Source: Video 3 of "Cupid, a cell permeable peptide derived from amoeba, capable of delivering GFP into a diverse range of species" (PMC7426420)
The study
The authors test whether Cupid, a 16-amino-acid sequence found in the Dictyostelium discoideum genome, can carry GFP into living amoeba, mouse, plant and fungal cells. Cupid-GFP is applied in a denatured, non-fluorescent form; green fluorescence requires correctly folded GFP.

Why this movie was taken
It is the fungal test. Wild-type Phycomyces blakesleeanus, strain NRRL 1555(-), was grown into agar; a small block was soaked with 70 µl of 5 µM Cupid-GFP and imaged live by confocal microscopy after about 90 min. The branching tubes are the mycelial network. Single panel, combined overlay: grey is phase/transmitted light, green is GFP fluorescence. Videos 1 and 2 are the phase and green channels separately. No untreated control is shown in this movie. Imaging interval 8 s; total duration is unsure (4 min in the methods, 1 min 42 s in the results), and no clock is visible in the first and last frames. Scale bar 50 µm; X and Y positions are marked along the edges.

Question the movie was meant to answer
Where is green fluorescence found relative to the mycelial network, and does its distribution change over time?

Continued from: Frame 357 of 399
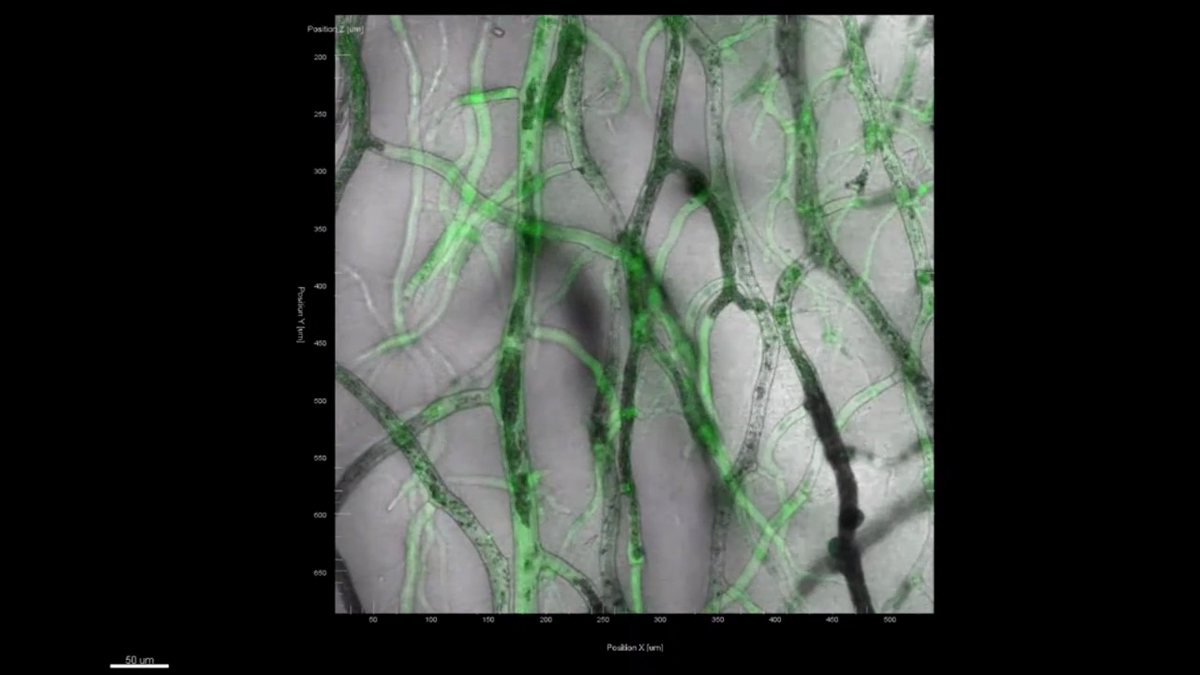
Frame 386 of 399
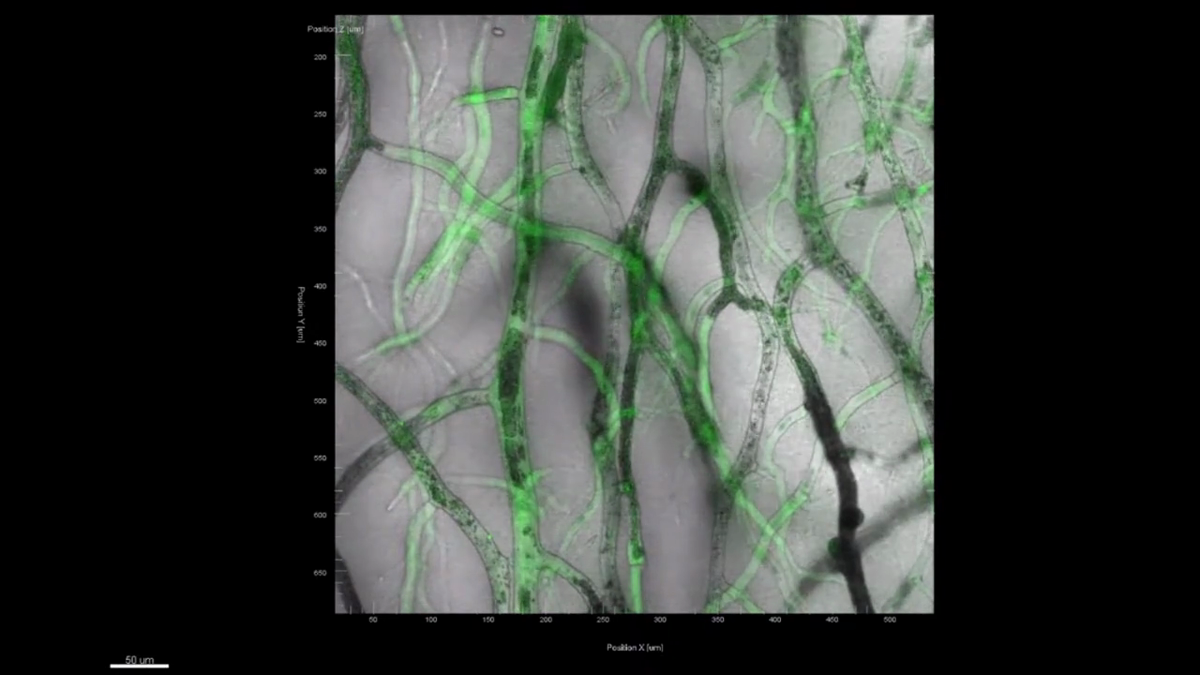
The trunk keeps streaming toward the crossing hypha, and its next batch of organelle clusters is getting past the crossing. Dark material now extends beyond the crossing behind the elongated body, which has itself moved roughly 30 µm farther away, so the swelling slows supply without stopping it. At the other end, the tail of the dark column advances roughly 35 µm in small steps. The contents at the swelling's front shift less, so the column shortens again, as expected where the tube widens.

Behind the column, small bodies enter the clear cytoplasm around the lower side branch, which suggests that further material is arriving from behind.

GFP-channel signal fills the stretch the tail has left, and is interrupted where dark bodies arrive beyond the crossing. Local gains and losses thus follow the trunk's contents rather than new uptake. The boundaries in the curved hypha and at the narrow hypha's bulge hold, and dim hyphae show no clear gain.

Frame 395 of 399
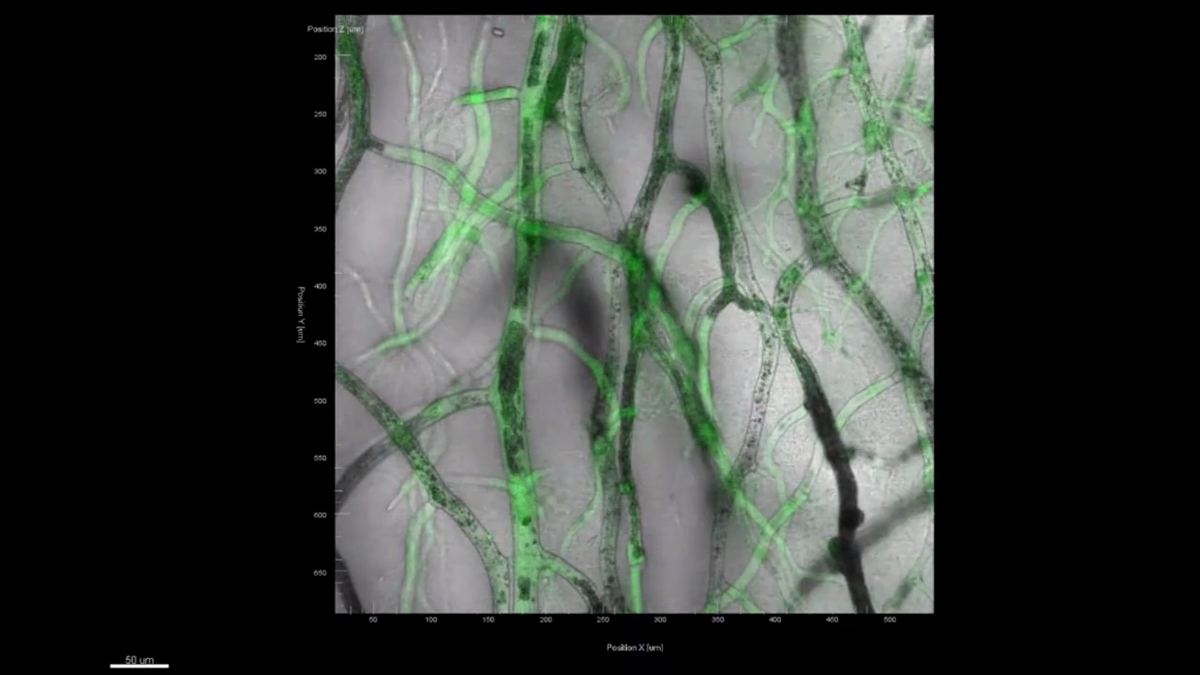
The trunk changes little over this short interval, and its streaming toward the crossing hypha shows at most as a small advance. The dark organelle column still occupies the swelling, its tail shifting no more than about 10 µm. Small bodies near the lower side branch change spacing in the clear cytoplasm behind it, probably the start of the next batch. The interval is too short to follow the return lane.

GFP-channel signal still fills cytoplasm around these bodies, and bright and dim hyphae keep their ranking. The boundaries in the curved hypha and at the narrow hypha's bulge hold.

Across the movie, then, signal lies along the mycelium, apparently inside many hyphae, and is rearranged locally as contents stream both ways. Its network-wide pattern stays stable, but signal falls by roughly 30% in bright and dim hyphae alike, probably through bleaching or a slow focus change. Nothing suggests net uptake during the recording, and entry itself was not observed. Without an untreated control, autofluorescence could still contribute.

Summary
Phycomyces hyphae share a largely continuous cytoplasm, and streaming carries organelles and nutrients through it. Here the mycelium, after about 90 minutes with Cupid-GFP, already shows GFP-channel signal along most hyphae at frame 1. The movie holds about 199 distinct images, which would take some 26 minutes at 8 s each, matching neither stated duration. Frame numbers are therefore the safest times.

From frame 1 onward, the wide trunk carries two opposed streams. Large dark bodies, probably packed organelles, move steadily toward and past the crossing hypha at about 0.5–1 µm per frame. Smaller bodies return along the opposite wall, and beyond the crossing one large assembly does too (211–303). The main stream slows to about 0.55 µm per frame at the swelling beside a side branch, from about 0.95 in the narrower tube below, so its contents crowd there. One mass passes through by 201, a second occupies the swelling until about 276, and the next column takes its place by 327. By 386–395 the column's tail has left clear, bright cytoplasm near the lower side branch. Opposed streams within one tube argue against a single pressure push and point to motors or a circulating flow.

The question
The movie answers this partly. GFP-channel signal follows the hyphae, while the agar between them is mostly dark (frame 1). In the trunk, the signal fills space around moving bodies and shifts with the clear gaps (82, 276, 395), supporting a location inside the tube, probably the cytoplasm. Its local distribution therefore changes with streaming, but the network-wide pattern holds. I see no spread into dim hyphae; signal falls by roughly 30% overall, probably from bleaching or focus.

Entry was not observed. Without an untreated control or a GFP-without-Cupid control, the movie cannot separate Cupid-delivered, refolded GFP from autofluorescence or show that Cupid was needed.

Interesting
First, the trunk runs two-way traffic, with a slow zone at the swelling. Two-way flow is usual in mycorrhizal hyphae [PMC11882455]. I am confident of both lanes and of the slowing, less of their cause. The wider tube could explain the slowing without extra drag. Tracking injected beads, with osmotic changes or cytoskeletal inhibitors, would separate flow from motors.

Second, the dark bodies interrupt the signal, and their departure brightens the cytoplasm (82, 395). They may exclude GFP or merely block light. The pattern is clear; its cause is not. Vacuole, lipid and nuclear dyes with optical sections would identify them and test exclusion.

Third, smooth, bright segments meet organelle-packed ones at boundaries that hold throughout, in the curved hypha and at the narrow hypha's bulge. Septa or plugs may isolate damaged segments that take up protein passively, or are autofluorescent. I am moderately sure of the boundaries, but overlap could mimic one. Wall staining, viability dyes, photobleaching across the boundary and untreated hyphae would test this.

